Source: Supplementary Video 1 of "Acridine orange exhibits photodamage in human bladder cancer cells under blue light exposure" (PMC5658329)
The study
The authors stain cultured human bladder cancer cells with acridine orange (AO), a dye commonly used to detect acidic vesicles in autophagy studies, and test how AO and blue light, alone and together, affect the cells.

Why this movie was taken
To watch AO-stained living cells under the fluorescence microscope, whose blue excitation light (465-495 nm) is also the light exposure. Cells in glass-bottom dishes were given 1 µg/ml AO for 30 min, then fresh medium, and were kept from other light before filming. With blue excitation, AO gives green fluorescence in cytoplasm and nucleoli and red or orange-red in acidic compartments such as lysosomes. Two separate recordings are placed side by side: the frames label T24 left and 5637 right (the supplementary legend says the reverse). Real-time recording, about 29 s per clip (Methods say 30 s); no clock is printed. Scale bars 50 µm.

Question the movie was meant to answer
Does the AO fluorescence in these living cells stay the same or change during blue-light illumination, and over what time?

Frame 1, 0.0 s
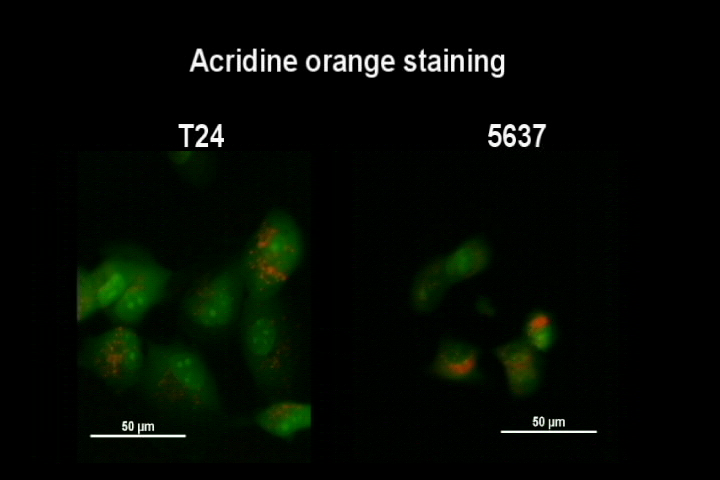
These bladder cancer cells are holding acridine orange (AO) in two pools, and the split shows that their acidic compartments still maintain a proton gradient. AO is a weak base: its uncharged form crosses membranes, but protons pumped in by the V-ATPase charge it inside lysosomes and other acidic vesicles, trapping it. There it becomes concentrated enough to stack and emit at longer wavelengths, while dilute dye, including dye bound to nucleic acids, emits at shorter wavelengths.

In the cells labelled T24, the long-wavelength signal sits in separate puncta clustered beside the nucleus, as expected for lysosomes and late endosomes. Dilute AO fills the cytoplasm and nucleus and picks out one to three RNA-rich nucleoli in several nuclei. The vesicle load varies from cell to cell. The smaller cells labelled 5637 carry theirs in compact patches or crescents, probably crowded vesicles that are not resolved here. The legend reverses the two names, so the line identities are uncertain.

The light that reveals AO also excites it as a potential photosensitiser. If the resulting reactive oxygen damages lysosomal membranes, protons and dye should escape, and the puncta should fade as cytoplasmic and nuclear signal rises; simple bleaching should dim AO without that transfer. One frame cannot show which will happen, nor whether the vesicles are autophagic.

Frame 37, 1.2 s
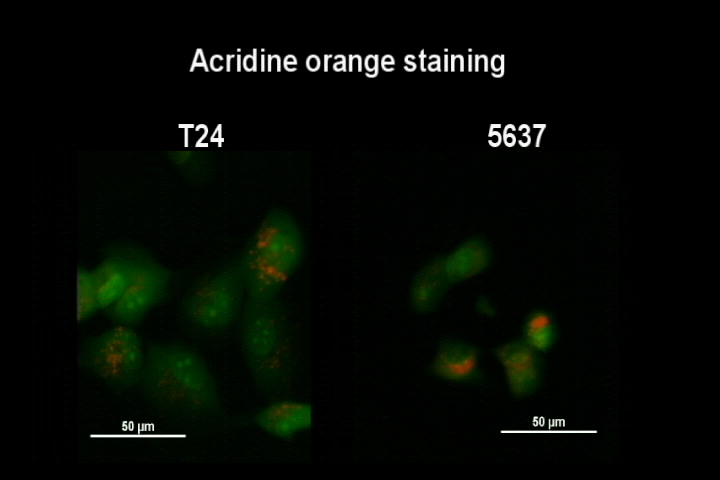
The dilute acridine orange (AO) pool is losing fluorescence before the lysosomal pool gives any sign of leaking. In the cells labelled T24, cytoplasm and nuclei dim progressively within about a second, with nucleoli still distinguishable, while the perinuclear puncta keep their positions and most of their brightness. Vesicle rupture should brighten the cytoplasm and nucleus as dye escapes, so this early loss fits photobleaching better: excited AO, or reactive oxygen it generates, probably destroys dye molecules faster than free dye can replace them. Loss of AO from its nucleic-acid sites could contribute, but the cells' intensity alone cannot separate the two.

The persisting puncta suggest that acidic vesicles still retain concentrated dye. Their larger reserve may mask some bleaching, so this does not exclude early membrane damage. The cells labelled 5637 change much less, keeping their compact vesicle patches; because they were recorded separately, a difference in light dose or prior exposure could explain this as readily as a difference in cell biology.

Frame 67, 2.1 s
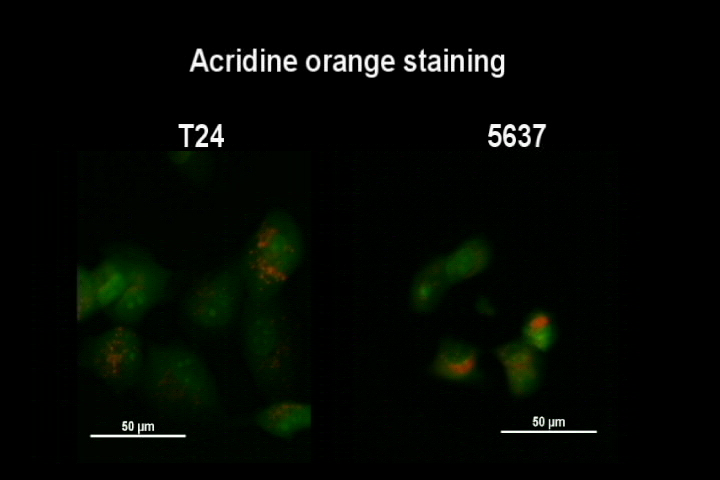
The cells labelled T24 keep losing fluorescence from dilute acridine orange (AO), with no sign that lysosomal dye is refilling that pool. Cytoplasm and nuclei dim steadily, and nucleoli are now hard to pick out in the more weakly stained cells, so RNA-associated AO is fading too. Proportional bleaching would also shrink their visible contrast, so this need not mean that dye has left the RNA. The heavily loaded cells keep discrete perinuclear puncta that have dimmed only slightly, which suggests that most of their vesicles still hold concentrated AO.

One cell labelled 5637 behaves differently: a small focus near one end gains shorter-wavelength signal while its surroundings barely change. A vesicle cluster there may be losing protons or dye, diluting stacked AO so that it emits at shorter wavelengths. That would be an early, local form of the predicted leak, but vesicles drifting into focus could look the same. The compact patches in neighbouring cells persist.

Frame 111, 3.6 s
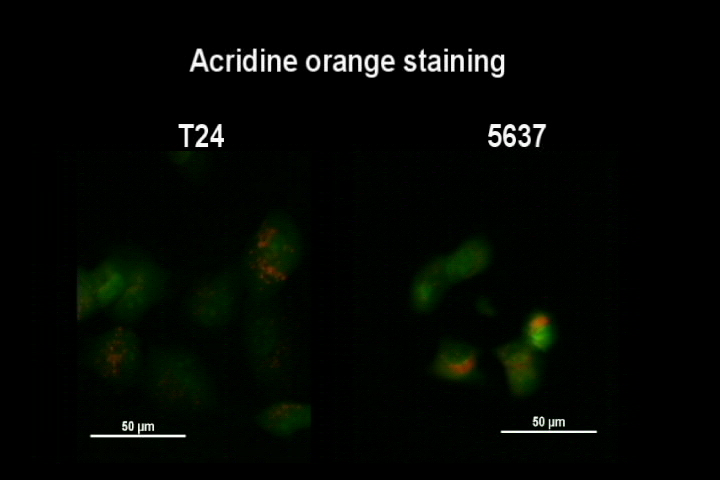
One cell labelled 5637 now gives the first flash that looks like vesicle failure. At about 2.6 s the small rounded cell lights up abruptly at its margin, where the long-wavelength patch meets the rest of the cell. Within about a second the flash begins to fade, leaving the other half of the cell brighter than before. Concentrated, self-quenched acridine orange (AO) would behave this way if a vesicle lost its barrier and its dye unstacked and spread. Bleaching can only dim AO, and the neighbours stay steady, so a lamp change is unlikely. The patch keeps nearly all its long-wavelength intensity, so probably only a few vesicles at its edge have gone.

The crescent in a neighbouring cell loses only a few per cent of its long-wavelength contrast and gains no shorter-wavelength signal, as expected from slow bleaching. The end focus in the elongated cell keeps roughly its new brightness.

The cells labelled T24 still show bleaching without refilling: cytoplasm, nuclei and nucleoli fade further, while the densest perinuclear puncta stay in place and lose signal more slowly. Most of those vesicles probably still retain concentrated AO.

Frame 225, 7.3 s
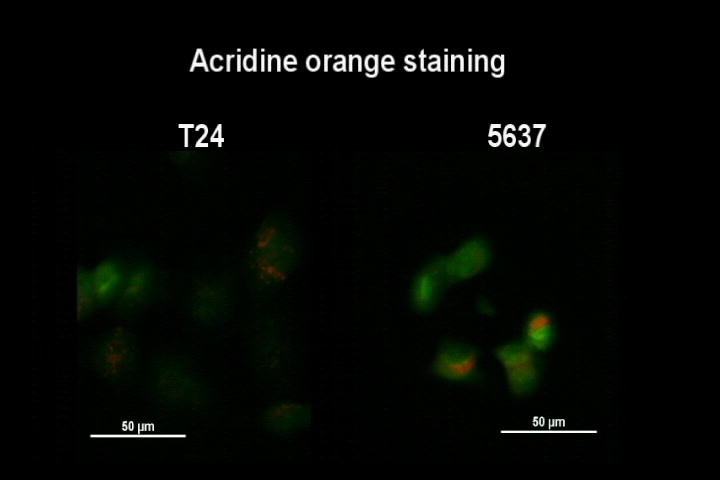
One cell of an adjacent T24-labelled pair now departs from simple bleaching. From about 4 s it brightens in steps, with local foci at about 4.0, 5.0, 6.6 and 7.1 s, so its shorter-wavelength acridine orange (AO) signal stops falling and edges up. Its partner keeps dimming overall, but at about 5.6 s a small focus lights up at a faint cluster of long-wavelength vesicles. Neighbours under the same light still fade, so a brighter lamp cannot explain it. Abrupt, separate steps fit single vesicles or small groups losing protons and dye; AO unstacking inside still-intact vesicles would look similar.

The vesicle-rich T24-labelled cells lose punctate signal gradually and in place, with no matching cytoplasmic rise, which still favours bleaching there.

In the 5637-labelled cells, the focus at one end of the elongated cell brightens and lengthens. The cell touching the rounded one lights up near its upper corner from about 4.6 s, and that region stays bright, so released AO is probably accumulating there. The compact patch and the crescent lose long-wavelength contrast only slowly and persist, so most of their vesicles probably remain loaded.

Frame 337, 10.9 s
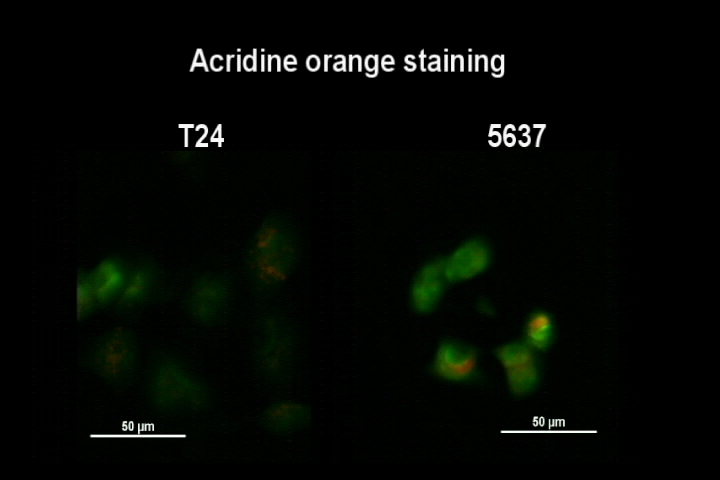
Acidic vesicles now release acridine orange (AO) in sudden local flashes in both groups of cells. In the 5637-labelled cell with the crescent, a small shorter-wavelength focus flares at about 9.1 s away from the crescent, more than doubling within 0.4 s, then broadens and fades over about two seconds as the surrounding cell brightens. Bleaching or focus drift would hardly give that sequence. Similar firework-like flashes are described when blue light and AO break lysosomes (PMC8616321). The crescent persists, so the failure is local. At about 10.7 s the rounded cell's patch gains shorter-wavelength signal without losing its longer-wavelength signal, which suggests partial unstacking in place.

In the vesicle-rich T24-labelled cell at lower left, a focus lights up just beyond the tail of its puncta at about 8.7 s and is half gone 0.4 s later. This ties a flash to a visible vesicle cluster, while most puncta there keep dimming slowly.

The dilute signal in the remaining T24-labelled cells reaches its lowest point between about 6.5 and 9 s, then begins to climb. Release is probably starting to outrun bleaching. The elongated 5637-labelled cell now looks like two touching cells, and both brighten diffusely.

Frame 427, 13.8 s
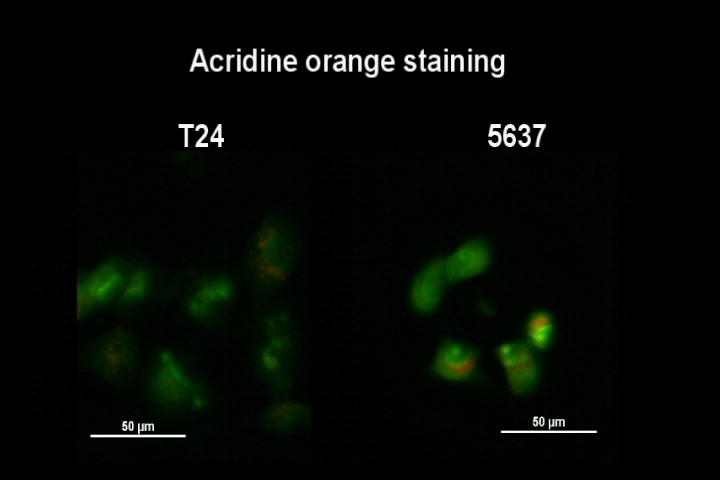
Three T24-labelled cells with smaller, dimmer vesicle clusters now discharge acridine orange (AO), each in its own sequence of flashes. Their dilute signal was already climbing slowly. The lower cell first flares beside its puncta at about 12.1 s, and its nucleus-facing edge then brightens, with foci at both ends by 13.8 s. The central cell brightens at its cluster at 12.6 s, then a strong focus lights up away from the main cluster at 13.1 s and softens as signal spreads. The cell near the field's edge flares at its own cluster at 12.9 and 13.5 s. Most of these sites match vesicles seen at the start, so leaking acidic vesicles are the likely source. First flashes within about a second suggest similar accumulated photodamage, though three cells could coincide by chance.

Before its flares, this last cell already shows a faint arc along the side of its nucleus facing the vesicles, so AO was probably leaking and collecting there beforehand.

The vesicle-rich neighbours gain dilute signal gradually without a bright flash in this interval. In the 5637-labelled cells, a new focus lights up in the hollow of the crescent at about 13.4 s, and a stronger one appears at the neighbour's corner soon after, supporting local, repeated release.

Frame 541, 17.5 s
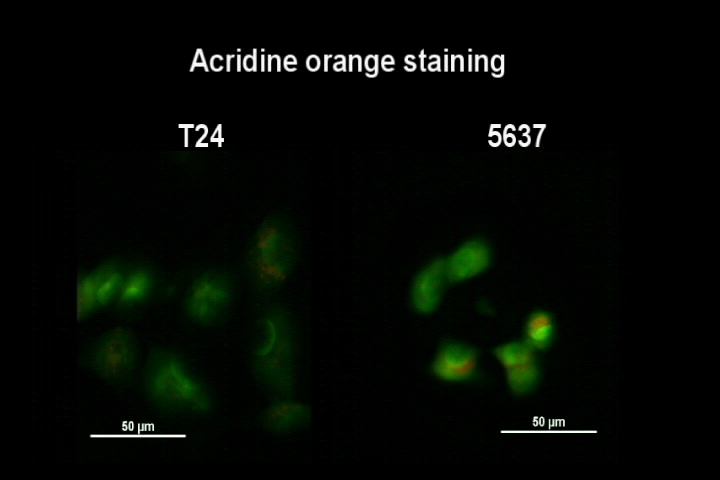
Acridine orange (AO) released in the T24-labelled cells now spreads through the cytoplasm but does not fill the nucleus evenly. In the lower cell the end foci fade within about a second, leaving broad signal on the vesicle side, while the nuclear interior stays about as dark as after bleaching. In the cell near the field's edge the foci dissolve and the arc seen faintly earlier strengthens, its contrast roughly doubling between 14 and 17.5 s. The arc lies on the nuclear margin facing the vesicles, so released AO may be binding perinuclear, RNA-rich ER or the nuclear envelope, although a displaced membrane edge is possible.

Release is staggered. One cell of the adjacent pair brightens in steps over about four seconds while its partner does not, and the lower cell lights up again internally at about 16.5 to 17.5 s, so its supply is not exhausted. The vesicle-rich cells keep dim puncta and gain dilute signal slowly without bright flashes, as expected if some leakage is gradual.

In the 5637-labelled cells, the corner focus and the focus in the crescent's hollow soften into their surroundings. The crescent keeps losing contrast as shorter-wavelength signal rises around it, so its vesicles are probably emptying gradually.

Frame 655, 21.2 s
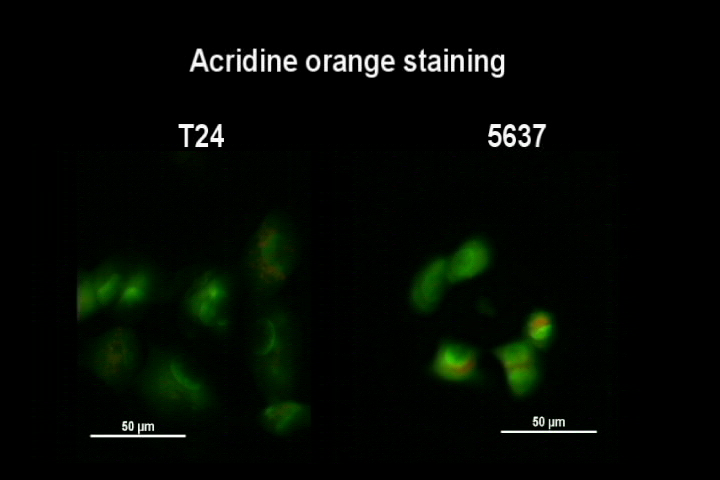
A T24-labelled cell at the field's edge with a heavier vesicle load now releases acridine orange (AO). A shorter-wavelength focus lights up at its margin at about 19.2 s and another appears at its opposite end at 20.9 s, while signal spreads through the cell and some puncta remain. Bleaching has therefore not made vesicle-rich cells incapable of release. The lower-left vesicle-rich cell also gives a small flash at its margin at about 20 s. The upper one shows no flash, but its dilute signal has risen by about two-thirds since its low point near 8 s, mostly over the side of its nucleus facing the puncta. It is probably leaking slowly rather than resisting.

The cell between it and the adjacent pair builds signal over about two seconds. A separate peripheral spot then lights up at about 20 s and is half gone within 1.2 s, suggesting another small release; a membrane bleb could also produce it.

In the lower cell the curved line persists, so AO there is probably bound or held at the nuclear margin. In the 5637-labelled cells, the crescent cell and its neighbour both flash at about 19.1 s. The hollow of the crescent, probably the nucleus or cytoplasm over it, keeps brightening.

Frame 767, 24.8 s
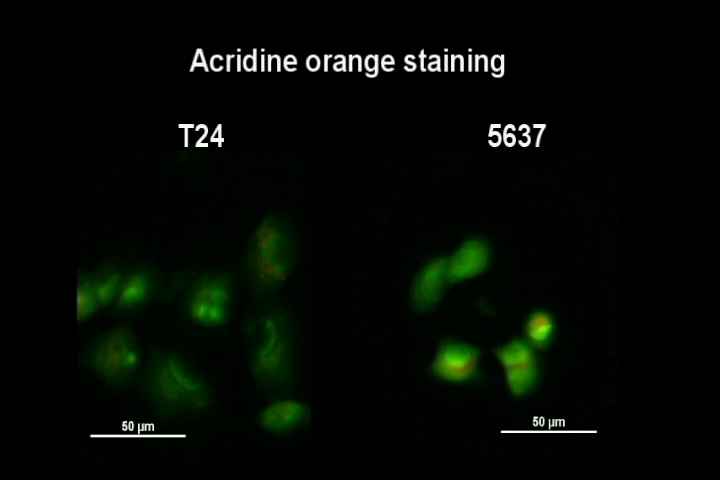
Acidic vesicles keep failing one small group at a time, now most clearly in the lower-left vesicle-rich T24-labelled cell. At about 22.7 s a bright focus lights up inside its puncta cluster, doubling the local signal within about 0.2 s, and spreads through the cluster. A sharper one appears at 24.8 s over its nucleus, near where its nucleolus was visible at the start. The first links acridine orange (AO) release directly to visible vesicles. The second could be a vesicle lying above the nucleus or AO reaching a binding site there. Puncta remain, so the store is only partly lost. The upper vesicle-rich cell still gains dilute signal without a bright flash.

The central cell releases again, with foci at about 23.5 and 24.2 s. The cell at the field's edge flares at several sites between 23 and 24.3 s. In the cell with the arc, a spot below the arc lights up at 23.5 s and fades as others appear near its upper end, so its vesicles were not exhausted.

In the 5637-labelled crescent cell, a marginal focus more than doubles at about 21.4 s and stays bright for more than a second. Shorter-wavelength signal then builds beside and over the crescent, probably as AO unstacks in the cluster.

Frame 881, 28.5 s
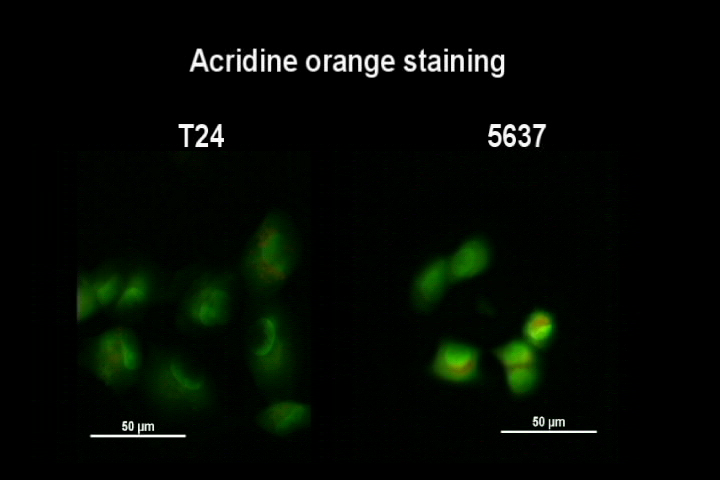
Acidic vesicles in the upper vesicle-rich T24-labelled cell now flash, after many seconds in which its dilute acridine orange (AO) signal rose only gradually. A focus lights up at its lower puncta at about 25.3 s and another near the opposite margin at about 26.4 s. Each rises within about 0.3 s and is half gone after roughly one and a half to two seconds, leaving the cell brighter. In its lower-left vesicle-rich neighbour the earlier focus broadens into a band beside the puncta, more foci light up at 26.4 and 27.8 s, and signal fills the cell. Both keep some puncta, so part of the store probably remains trapped.

The nuclear-margin arcs outlast the flares beside them, and in the cell near the field's edge the arc strengthens further, favouring AO bound or held at a boundary. In the 5637-labelled cells, the rounded cell and its neighbour continue to gain dilute signal while the touching pair dims slightly. The crescent and patch persist, now much less distinct.

Over this clip, bleaching dominates the T24-labelled cells first, then AO escapes in staggered bursts, from about 4 s in the brightest cell and about 8 to 13 s in most others. That pattern fits photodamage to acidic vesicles, but without a membrane or viability marker, rupture and cell death remain unproven.

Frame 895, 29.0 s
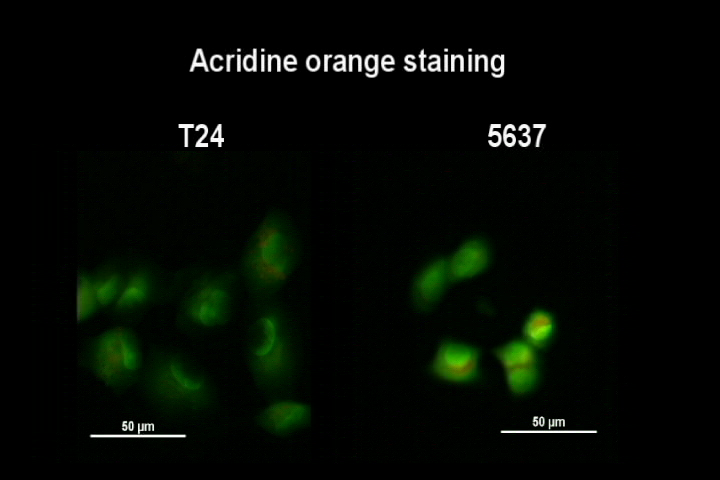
Acidic vesicles are still releasing acridine orange (AO) as the clip ends. In this last half second a small focus lights up at the upper edge of the T24-labelled cell cut off by the field's border, with local signal rising by about half. The 5637-labelled cell touching the rounded one brightens further along the side nearest it, gaining both longer- and shorter-wavelength signal, as expected if crowded AO is becoming less self-quenched. The other cells hold the distribution they had reached. Dim puncta in the vesicle-rich T24-labelled cells, and the fading crescent and patch in the 5637-labelled cells, indicate that some vesicles probably still hold concentrated dye.

The arcs, and the band beside the lower-left cell's puncta, keep their shape and sharp edges. Free dye should even out across a cell within about a second, so this AO is probably bound or confined at a boundary, plausibly the nuclear margin.

The clip therefore ends with AO redistributed but not fully released. Whether these cells survive the light dose cannot be judged from AO alone.

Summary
Acridine orange (AO) is a weak base that becomes trapped and stacked inside acidic vesicles, where it emits at longer wavelengths. Dilute or nucleic-acid-bound dye emits at shorter wavelengths. At 0.0 s, the T24-labelled cells show perinuclear puncta, heavy in some cells and faint in others, and stained nucleoli. The 5637-labelled cells show compact patches or a crescent.

The T24-labelled cells first bleach: most lose about two-thirds or more of their shorter-wavelength signal by 6.5 to 9 s, while puncta dim more slowly and stay in place. Dilute signal then climbs. Abrupt local flashes begin at about 4 s in one bright cell, 8.7 s in one vesicle-rich cell, 12 to 13 s in three lightly loaded cells and 19 to 25 s in the remaining vesicle-rich ones. A flash typically rises within about 0.4 s and fades over half a second to a few seconds as surrounding signal rises. Several start at visible vesicle clusters, so photo-oxidised vesicles are probably losing protons and dye in small groups. By 29.0 s, puncta are weaker and curved bands lie along nuclear margins.

The 5637-labelled cells lose little dilute AO at first. Local flashes begin within the first three seconds and recur to the end, and dilute signal roughly doubles, while crescent and patch fade without disappearing.

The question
AO fluorescence changes within seconds, and the movie answers that clearly. The 0.0 and 3.6 s frames show early loss of dilute signal in the T24-labelled cells; 9.1, 13.8 and 24.8 s show localised gains; 29.0 s shows shorter-wavelength signal spread or held in bands, with reduced puncta. The 5637-labelled cells mainly gain dilute signal.

The cause is answered only partly. Bleaching followed by vesicle leakage fits best, and blue light is known to make AO break lysosomes with green flashes (PMC8616321, PMC10459729). The puncta stay in register and neighbours change independently, so drift and lamp changes are unlikely, but AO unstacking in intact vesicles could contribute. Without an unstained or low-light control, the roles of dye and light are not separated. Separate recordings and conflicting labels prevent a firm comparison of the lines. Survival is untested here; in the paper's 36 h companion movies, treated cultures of both lines fail to expand as controls do, but those are other cells and not this exposure.

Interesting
Release had two forms: sudden flashes, and a slow rise of dilute signal that began at about 8 s even in the upper vesicle-rich cell, 17 s before its first bright flash. Slow leakage may come from many small vesicles or from partial proton loss, and flashes from large or densely loaded ones. Confidence is moderate that both occur and low on their cause. A preloaded dextran would separate true rupture from proton loss, and antioxidants would test for oxidative damage.

Persistent curved bands formed on the nuclear margin facing the puncta in several T24-labelled cells, one appearing about a second before that cell's first flash. Dye may bind perinuclear ER or the nuclear envelope, or be confined at a damaged boundary. Confidence in the bands and their position is fairly high. Nuclear-envelope and ER markers with confocal imaging would locate them, and photobleaching recovery would test binding.

Released AO did not refill every nucleus. In the lower cell and the one with the arc, nuclear interiors ended at about 25 and 40% of their starting signal although nearby cytoplasm exceeded its own, and the lower cell's nucleoli did not regain contrast. The central cell's nuclear region did recover. AO may be captured before it enters, or its nuclear RNA sites may be altered; out-of-focus signal limits confidence. A nucleolar protein marker and fresh AO given after illumination would help distinguish these.

